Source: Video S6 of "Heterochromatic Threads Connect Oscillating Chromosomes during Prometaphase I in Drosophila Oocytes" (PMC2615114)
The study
The authors film living Drosophila melanogaster oocytes in meiosis I to ask how homologous chromosomes that have not recombined (achiasmate) behave on the spindle before metaphase arrest.

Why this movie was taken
It is one of a set of FM7/X oocytes filmed in mid-prometaphase I. The balancer FM7 suppresses X recombination, so the two X chromosomes are achiasmate; the tiny 4th chromosomes always are, while the large autosomes are normally held together by chiasmata. Dissected oocytes (about stage 13) were injected with OliGreen (DNA) and rhodamine-tubulin (spindle). This single-panel greyscale version shows DNA fluorescence only; the spindle is not visible, and a companion movie with the same caption (Video S5) also shows tubulin. Confocal maximum projections of 10 planes 1 µm apart, 23–24°C; about 42 s per frame by the printed clock, 0 to 36.76 min. No scale bar; no chromosomes are labelled in the frames supplied.

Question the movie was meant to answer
Do the achiasmate X chromosomes change position relative to each other and to the main chromosome mass during this period, and if so how and when?

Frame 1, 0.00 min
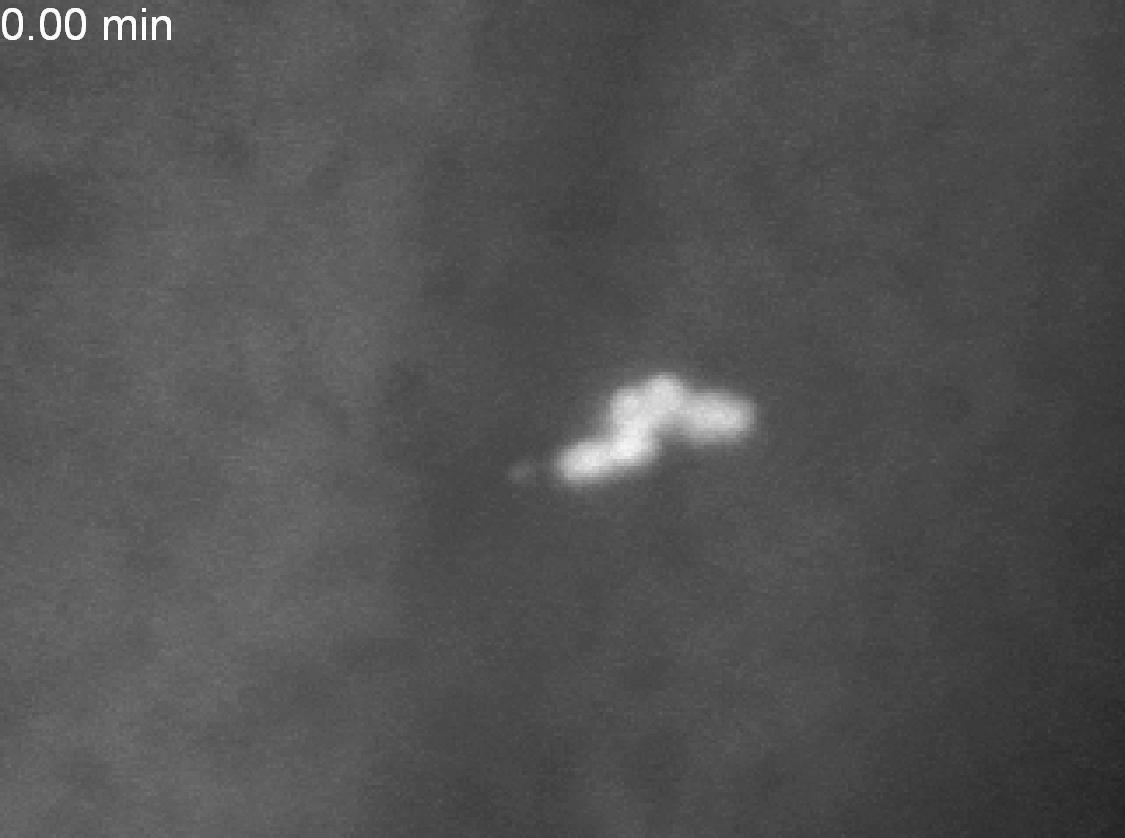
This oocyte has already organised a bipolar meiotic spindle without centrosomes: in fly oocytes generally, microtubules gather around the chromosomes and motors such as Ncd bundle them into tapering poles. Chiasmata normally hold the large autosomes together, so opposing pulls on their kinetochores balance near the spindle middle. The FM7 and normal X have no such link, nor do the tiny 4ths. Other work shows that these partners pair through heterochromatin, and that the chromosome-arm kinesin Nod pushes chromosomes toward the spindle middle (PMC3154956). The movie tests whether the Xs hold fixed positions or move relative to each other and the autosomes.

At the start, the chromosomes are strung out rather than packed into one compact mass. OliGreen shows a lobed central body, probably mostly autosomes, with one elongated lobe extending from each end, both still touching it. The tubulin companion film of this oocyte shows that this string lies along the spindle, so the lobes extend toward opposite poles. They may be the two Xs. But the lobe away from the small detached body carries about a quarter of the DNA signal, nearer what both Xs together should hold (about 24% from genome sizes) than one (about 12%). The Xs could therefore also be together on one side, although a projected image cannot fix dosage. The small, faint body beyond the opposite lobe is probably a 4th chromosome; its partner is not resolved. One frame cannot reveal movement.

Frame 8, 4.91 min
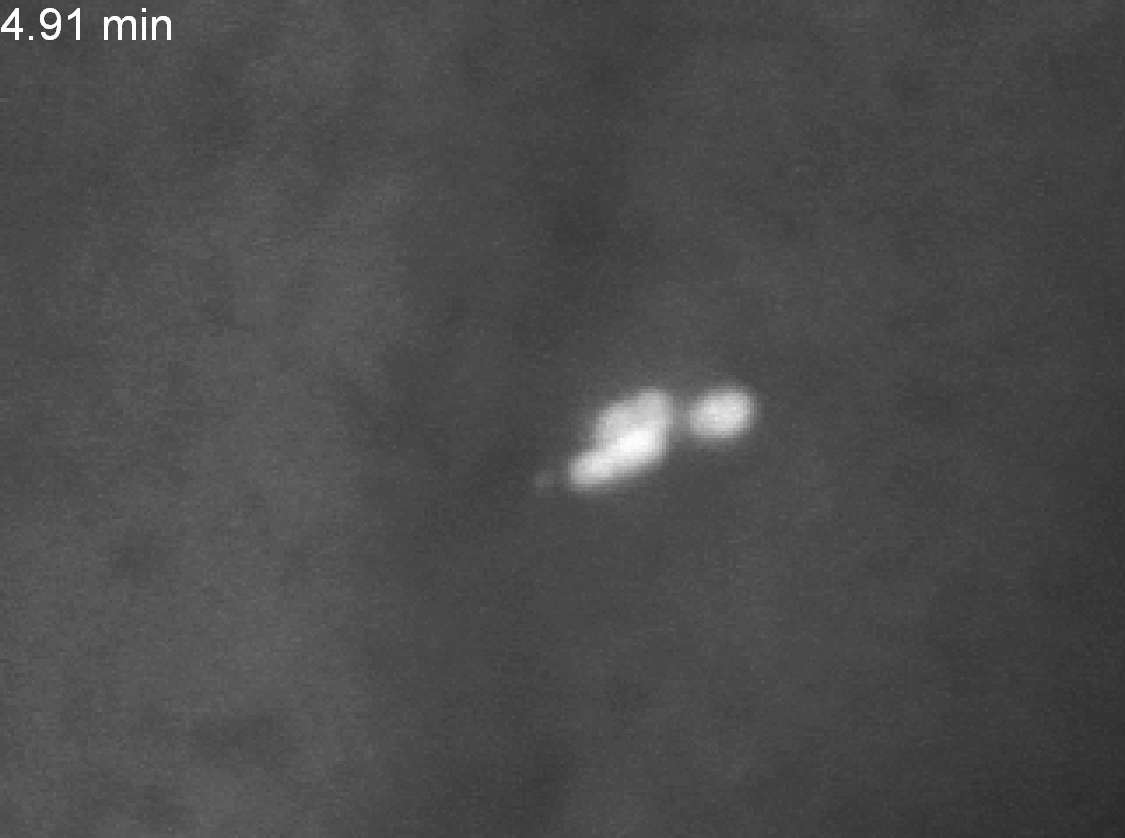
One chromosome body separates from the main mass, as expected of achiasmate chromosomes that no chiasma ties to the autosomes. The end lobe on the side away from the small 4th candidate shortens and tilts, its neck to the autosomes thins, and between 4.21 and 4.91 min a gap begins to open. This supports reading that lobe as X material, because an autosomal arm would probably stay joined to its chromosome. It carries about 28% of the DNA signal, more than one X should hold and close to both, so it may be the two Xs together; other work on FM7-type oocytes found homologs sharing one side of the spindle (PMC2631148). Blur and projection inflate a small body's share, so a single X is not excluded. Its outer edge hardly advances: the gap comes mostly from the lobe rounding up and the main mass drawing back, so this is not a simple run toward the pole.

The opposite lobe now lies more closely alongside the autosomes. The probable 4th moves slightly out until about 3.5 min, then back toward that lobe's tip. Unequal, changing forces on the unlinked chromosomes, perhaps kinetochore pulling against Nod's push, could produce this asymmetry. Signal in the gap, still about 40% of the flanking level, may be blur or a chromatin link.

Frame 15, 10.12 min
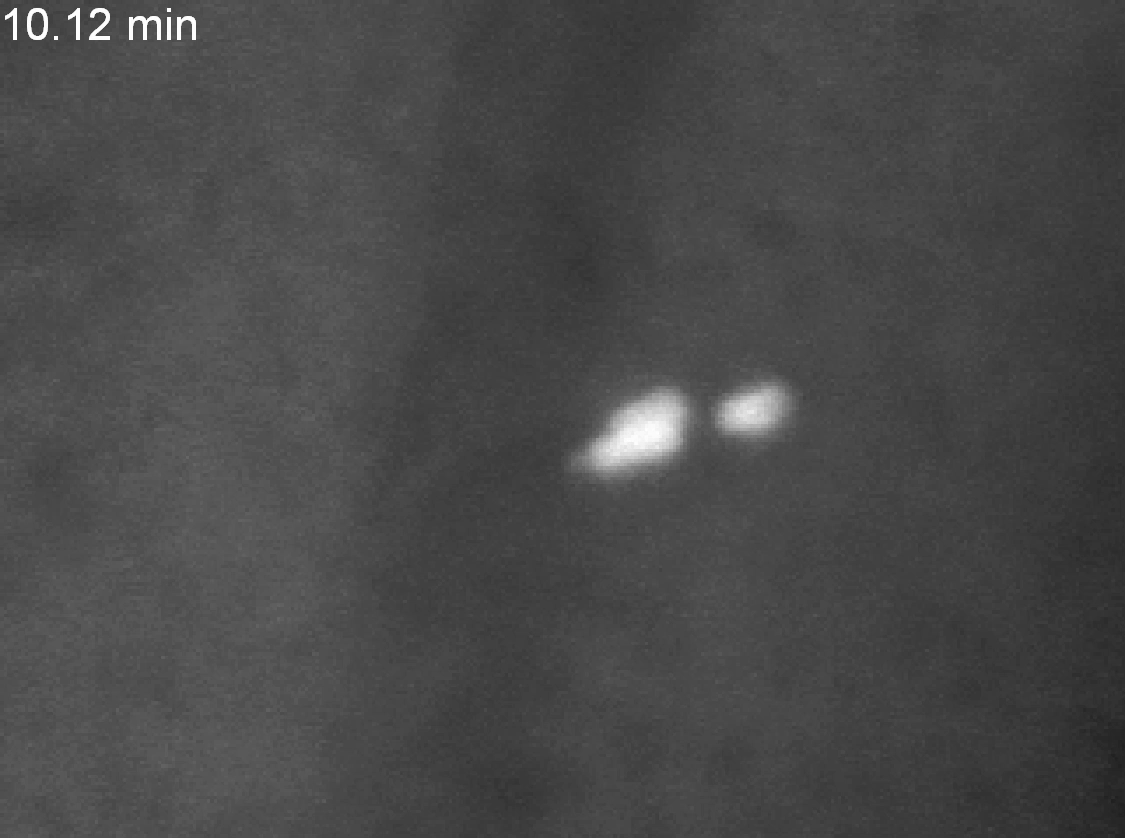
The freed body, the X candidate, completes its separation from the autosomes and stays apart. By 6.62 min the gap is empty of DNA signal and more than three times its width at 4.91 min; afterwards it changes little. Much of this is each body drawing in on itself: centre-to-centre distance grows by only about 10% by 6.62 min and 20% by 10.12 min. The forces on it have therefore come near balance rather than driving it to the pole, and the tubulin companion film shows it still within one half of the spindle, with the main mass near the middle. It holds a steady 27–29% of the DNA signal, so the possibility that it is both Xs together remains. It is nearly round at 6.62 min and elongated along the chromosome axis by 10.12 min. Probably it rotated or was stretched under pull from its kinetochores, although tilting in depth would look similar.

The probable 4th takes a different course. It stays away from the opposite lobe until about 7 min, then returns and meets its tip by 10.12 min. Such a reversal fits a small achiasmate chromosome under alternating poleward pull and Nod-driven push, with no chiasma to fix its position. The opposite lobe stays against the autosomes and is now hard to tell from them, so no second X is resolved there.

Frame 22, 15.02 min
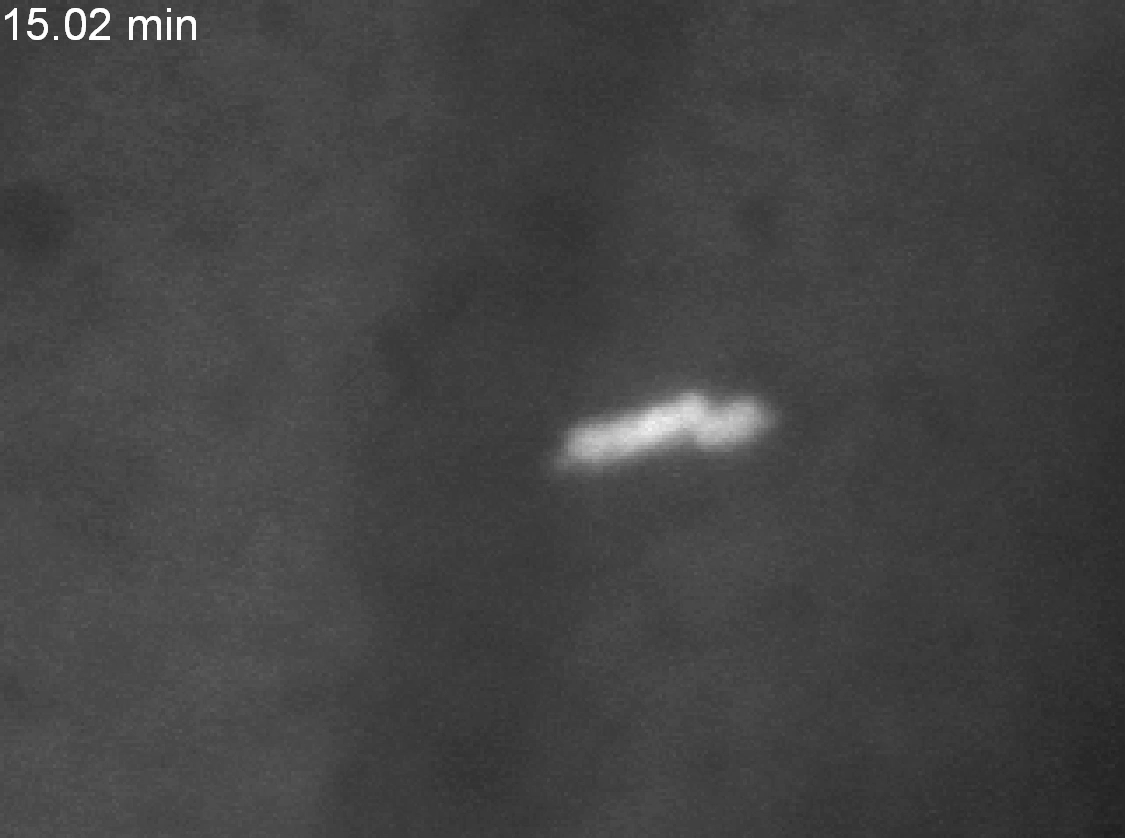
The X candidate's separation from the autosomes proves reversible. The gap holds through 11.52 min, nearly closes by 12.92 min, and by 13.62 min the two bodies touch, leaving only a notch between them by 15.02 min. Both sides contribute. The main mass lengthens and thins toward the X candidate, supplying somewhat more than half of the closure, while the X candidate moves inward by roughly a quarter to a third of its own length.

Probably opposing kinetochore pulls stretch the autosomal bivalents along the spindle while their chiasmata resist. An X hidden in the main mass sliding toward its partner could also produce the extension, as could the mass tilting into the imaging plane. The X candidate's inward step fits Nod's push or a relaxed poleward pull, but heterochromatic threads, known to link achiasmate homologs in other work (PMC4207608), could also draw it back if its partner lies in the main mass. The balance inferred at 10.12 min was therefore temporary. The probable 4th remains a faint tip at the far end, so the rejoining is not a general collapse of the chromosomes into a compact mass.

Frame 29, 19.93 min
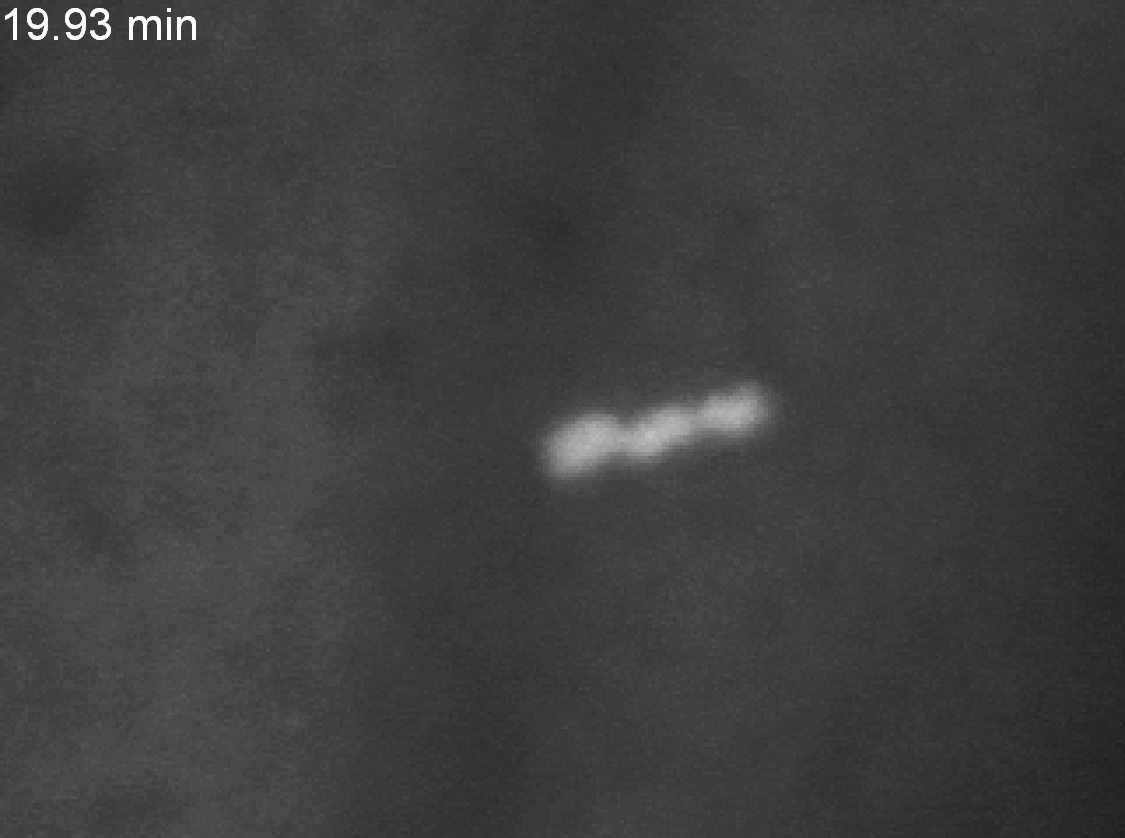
The chromosomes re-sort into a chain of three linked bodies while the chain lengthens by only about a tenth, so they are mainly being redistributed along the spindle rather than driven to the poles. The X candidate first presses against the main mass, then the mass itself constricts at 16.42 min, on the side nearer the probable 4th. The notch beside the X candidate smooths out by 17.12 min, and a neck is back by 18.53 min. All three bodies persist to 19.93 min, the necks still bridged by DNA signal or blur.

The body nearest the 4th may be the second X leaving the autosomes, placing the homologs on opposite sides. The DNA shares argue against that: about 37% in this body, 34% in the middle and 28% in the X candidate, where one X should hold about 12%. Two autosomal bivalents (roughly 35% and 39%) in line with both Xs together (24%) fit better, though projection makes this only a guess. Autosomes spread so far apart are uncommon in wild-type oocytes (PMC3154956). The 4th candidate protrudes until about 17.8 min, then disappears against the broadened end body, having probably moved inward or into overlap.

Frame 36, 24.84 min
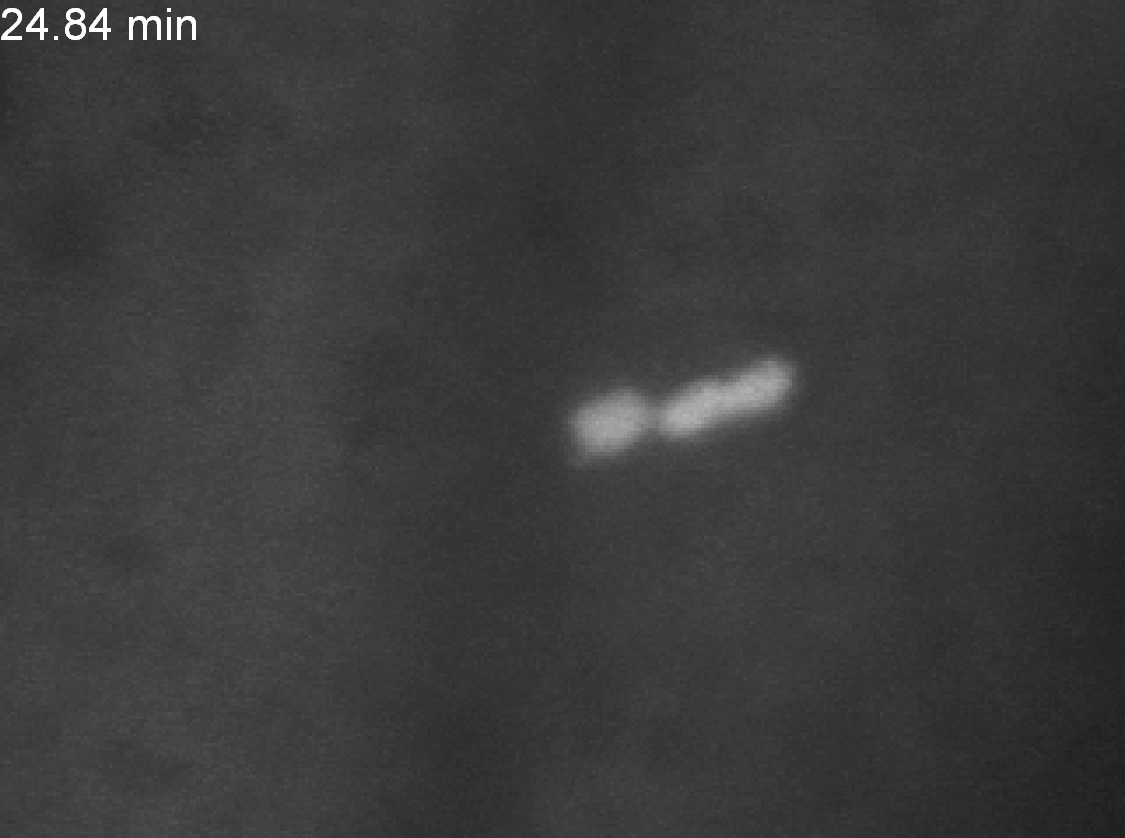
The chain now nearly breaks on the side opposite the first gap, between its largest body and the other two, showing that the chromosomes' associations are still changing. The neck thins by 21.33 min and is thinnest at 22.73 min, then refills partly by 24.84 min. Unlike the first gap it never empties: about a third of the flanking signal remains, from blur or from chromatin still joining the two sides. Meanwhile the X candidate merges with the central body into one elongated mass. Overall length changes by only a few per cent, so again the chromosomes regroup, probably under local imbalances between kinetochore pull and Nod's push, rather than spread poleward.

The parted body holds about 36–37% of the visible DNA, three times what one X should carry, so it is probably not an X alone; a whole autosomal bivalent, or an X overlapping other chromosomes, fits better. Its deep but incomplete separation makes a single stretched bivalent spanning this neck less likely, since chiasmata should resist it. A faint point returns at its outer edge by 23.43 min, probably the 4th candidate emerging from overlap.

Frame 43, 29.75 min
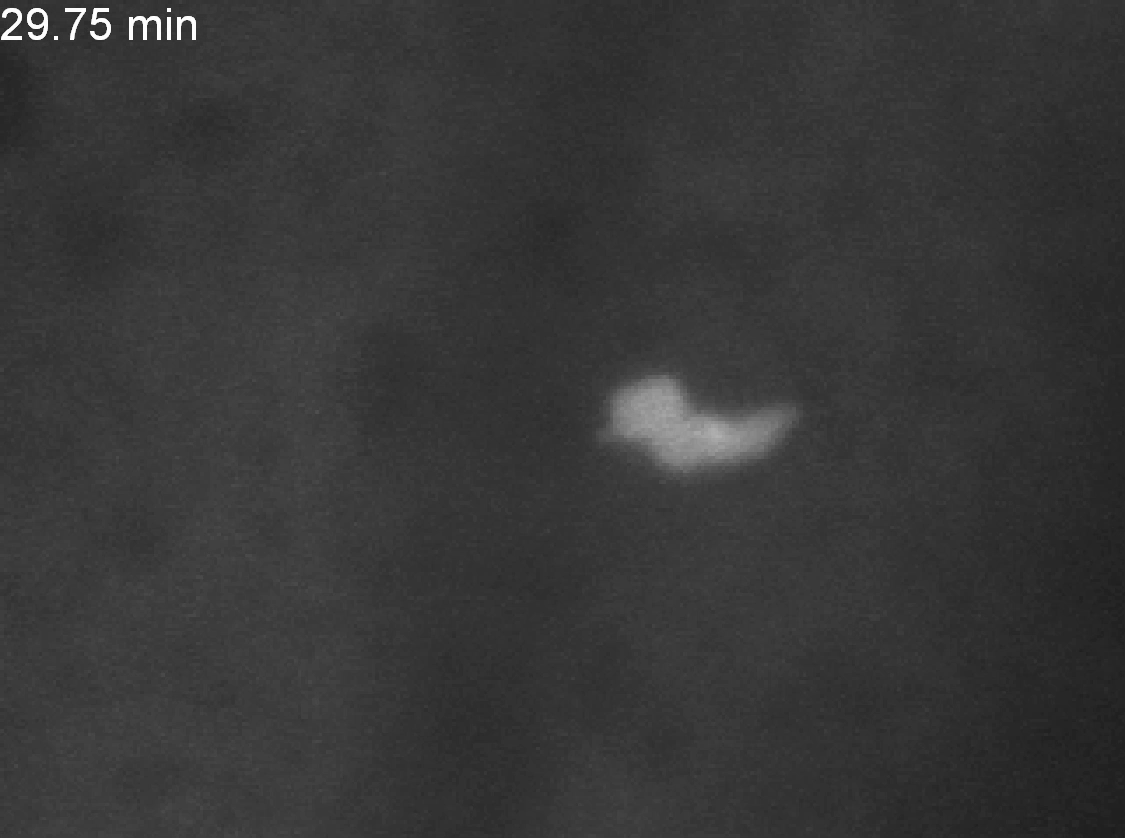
The chromosomes draw back together, so the second separation also proves reversible. The gap beside the largest body is mostly filled with DNA signal by about 25.5 min and closed by 26.94 min. By 28.35 min that body has shifted across the spindle and begun to overlap the elongated mass, giving a stepped outline. The whole array is now nearly a fifth shorter, unlike the earlier regrouping at nearly constant length. The tubulin companion film shows the spindle bending in this interval and widening around the chromosomes, with less shortening than the array. Bending therefore explains part of the curved outline, but probably not all of the shortening. Weaker poleward pull, Nod's push or heterochromatic links could each draw the chromosomes inward.

The X candidate is no longer distinguishable: its notch is gone, and the elongated mass has become one curved, tapering body. From about 27.65 min a faint thin projection extends from its tip, then shortens to a taper after 28.35 min. This may be the second 4th, or a stretched chromosome end. By 29.75 min the first 4th candidate protrudes from the opposite end, so the 4ths may face opposite poles, though the Xs' positions remain unresolved.

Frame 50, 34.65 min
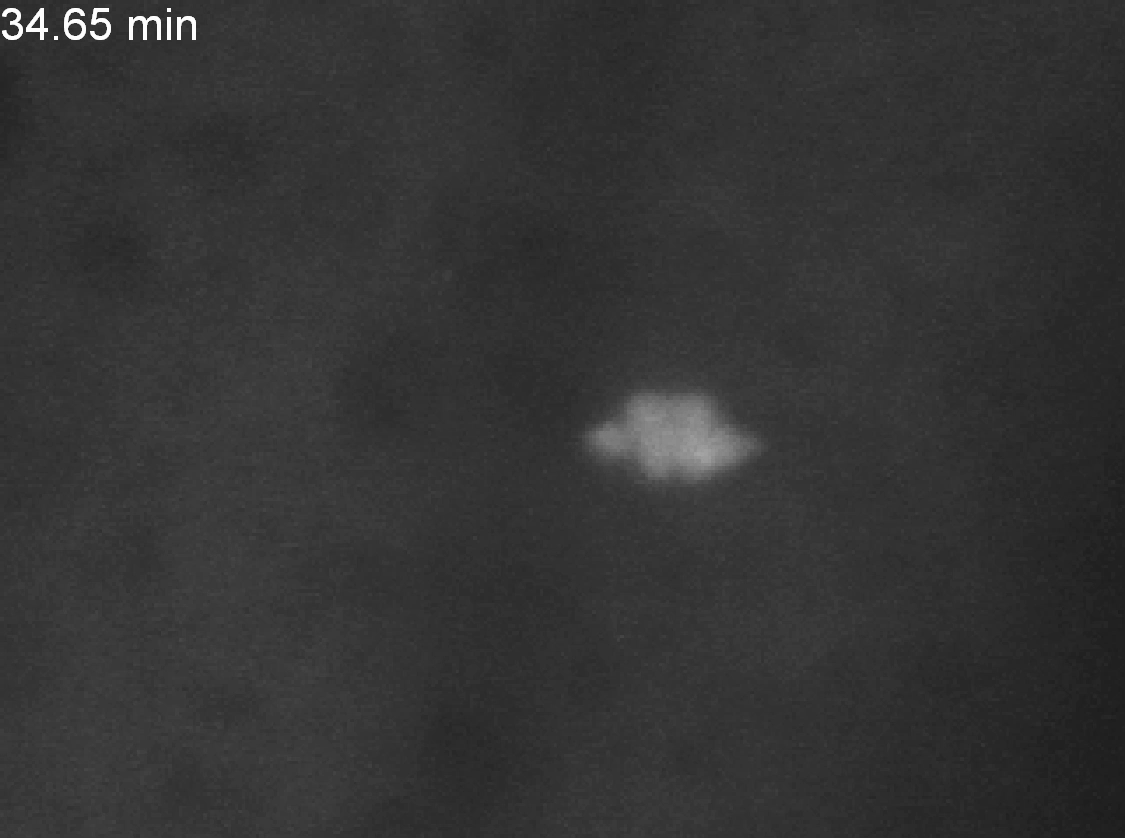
The chromosomes first gather into a compact mass, then smaller lobes re-emerge on opposite sides, so compaction does not lock everything in place. The curved body draws in and lies alongside its neighbour. By 32.55 min the main mass is a squarish block over a third shorter than at 29.75 min. This resembles congression, in which achiasmate chromosomes out on the spindle rejoin the chiasmate mass (PMC4321026), probably with bivalents lining up side by side at the spindle middle while Nod or heterochromatic links draw the Xs inward. The tubulin companion film supports this: the spindle straightens and turns, but its visible length falls only about a tenth, so tilting in depth explains little of the shortening.

Faint points flank the block at 31.85 and 32.55 min, which strengthens the reading that the 4ths lie toward opposite poles, outside the autosomes. From 33.25 min lobes grow out at both ends, one becoming a distinct knob by 34.65 min. Each lobe then holds roughly a tenth of the DNA signal, close to a single X and far less than the earlier end bodies. The knob is larger than the 4th candidate, which it now hides, so it may be one X leaving the mass, with its homolog in the opposite taper. Neither X can be traced through the compact stage, so whether they kept or exchanged sides, or left one shared side, is unknown.

